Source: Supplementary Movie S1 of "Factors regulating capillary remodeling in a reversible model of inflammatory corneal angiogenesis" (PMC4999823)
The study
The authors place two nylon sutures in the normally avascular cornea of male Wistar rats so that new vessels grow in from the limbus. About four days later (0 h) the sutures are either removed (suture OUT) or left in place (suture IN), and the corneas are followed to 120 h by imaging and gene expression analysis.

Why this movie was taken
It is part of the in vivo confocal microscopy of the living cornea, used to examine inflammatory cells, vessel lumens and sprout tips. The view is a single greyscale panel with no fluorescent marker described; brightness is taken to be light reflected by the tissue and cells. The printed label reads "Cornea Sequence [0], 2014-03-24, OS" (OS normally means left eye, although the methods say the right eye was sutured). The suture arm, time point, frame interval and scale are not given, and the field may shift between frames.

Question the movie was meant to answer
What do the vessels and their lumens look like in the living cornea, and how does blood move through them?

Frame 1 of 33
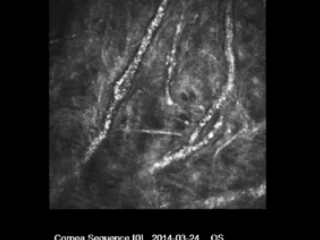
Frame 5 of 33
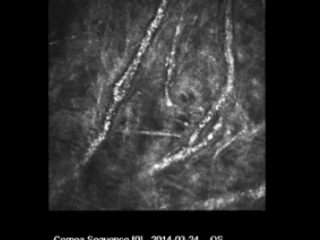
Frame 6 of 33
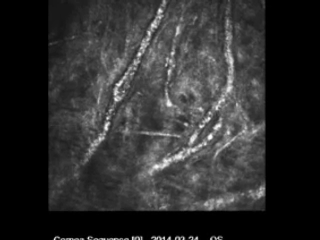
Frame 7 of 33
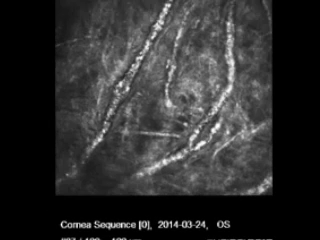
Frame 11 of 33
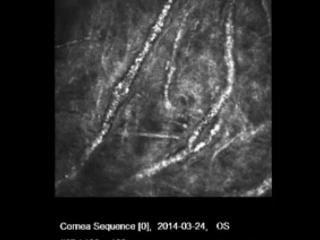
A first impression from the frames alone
Fixed dark core in the bulge, with blood cells passing on both sides. Seen: a dark core recurs at the same bulge in all six scans while the cells around it change. Its outline is not constant: it looks like a compact hole around frames 7-13, a longer slit at 20-25, and a lens flanked by two channels at 32-33. Known: tissue pillars and small loops split lumens during intussusceptive remodelling. Inference: a fixed partition explains the recurrence better than chance plasma gaps. The changing outline suggests either a partition elongated or tilted in depth, such as a small loop, or changing cell packing at its ends. Formation of a split was not seen.

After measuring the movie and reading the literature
Blood vessel divides around a small fixed island
In one bulge of a new vessel in a living rat cornea, a small dark island keeps its place in six of six scans while the blood cells around it are replaced, which fits the vessel splits that the authors already report and illustrate with this movie.

The tests that would identify this structure (a depth stack, a stain, a return visit) cannot be run on this movie. What follows concerns one bulge in one vessel, seen in six scans.

New vessels in the inflamed cornea can be remodelled by dividing one lumen into two. The first reader saw a bulge with a dark centre in every scan and proposed a fixed partition. The movie holds six different scans, each repeated as nearly identical frames. After alignment on surrounding tissue, the blood cell pattern changes but the core does not move. It is dark in six of six scans, at most 0.32 of the lumen's brightness scale, while no lumen position outside the bulge stays below 0.51. Sliding the scans along the vessel never reproduced this in 5000 trials, and shuffling within the bulge did not either. Located from five scans, the core was dark in the sixth every time and the darkest patch in five of six. Bright cells lie on both sides in six of six. The ring closes in six of six, but shallowly. The same kind of reading finds the obvious gap in the right-hand fork in six of six scans.

Some measurements weaken the case. Alignment errors of one pixel left the core darkest in 452 of 500 trials. In one scan the darkest point of the search box lay near the wall instead. The site was picked after looking. The changing outline could not be measured reliably, so tilt in depth and changing cell packing remain undecided; packing around a fixed island is enough.

Seen, then, is a fixed dark obstacle in a widened lumen. That it is tissue is inferred, as is flow through both channels. A small tissue island with a channel on each side is the best explanation. Overlap, a fold or a stuck cell are less likely but not excluded. At an assumed usual field size it is about 17 x 9 µm, too large for a thin pillar under one published limit, so 'small loop' is the better name.

This is not new. The paper reports intraluminal splits and cites this movie for them, counts holes by hand, and shows a similar hole in Fig. 2c. What remains open is origin: live imaging of sutured mouse cornea found vessels merging and no splitting event. The measurement adds only that this one hole is fixed and not a chance gap between cells.

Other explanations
1. Chance plasma gap or cell packing: about 2%. Against: shuffle, within-bulge and leave-one-out tests. Packing may well explain the changing outline around a fixed core.

2. Two vessels overlapping in depth, or a fold or twist: about 10%. For: one plane, no stack. Against: the channels close at both ends in 6 of 6 scans, but the barrier is shallow.

3. A poorly reflecting cell or clot stuck in the lumen: about 6%. For: it would also divide flow while the scans were taken. Against: the wall bulges outward here, and the paper reports holes of this look. Not excluded by pixels.

4. Optical, compression or repeated-frame artefact: about 2%. Frames do repeat within blocks, but the core recurs in six different scans that drift in the field.

5. Origin only: a loop left by joined sprouts, or two vessels merging (reverse intussusception), instead of splitting. Not excluded. PMC6045577 saw merging and no splitting event in sutured mouse cornea.

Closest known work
Nearest: PMC4999823 (source, opened). Same: this movie is cited for intraluminal splits, and similar holes are shown and counted in Fig. 2c. Different: this bulge is not named and its persistence is not measured. Left as new: only that this one hole is fixed over six scans.

PMC6045577 (opened): live imaging of sutured mouse cornea; parallel vessels merge and no splitting event was identified. Follows vessels over days with reporters, which this movie cannot.

PMC10706262 (opened): zebrafish vein plexus; separates pillars (4 µm or less) from meshes (more than 4 µm) and tracks their origin. Different tissue.

PMC8669669 (opened): chick membrane; tissue islands between channels are lost as capillaries coalesce, the reverse of splitting.

PMC5878196 and PMC6863948 (opened, passages only): same group's later cornea studies; the passages read describe constriction, persistent vessels and empty sleeves.

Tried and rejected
Core shape against depth: fixed-threshold outlines reached the edge of the search area in 5 of 6 scans, and the caption is cropped, with only about 101 µm (frames 26-31) and 100 µm (32-33) partly legible. No shape or depth trend is claimed.

Flow speed or direction: each block repeats one scan, so cells cannot be followed.

Whether the result depends on exact alignment: it partly does; 452 of 500 trials with up to 1 px error kept the core darker than everywhere outside.

Literature: six searches.

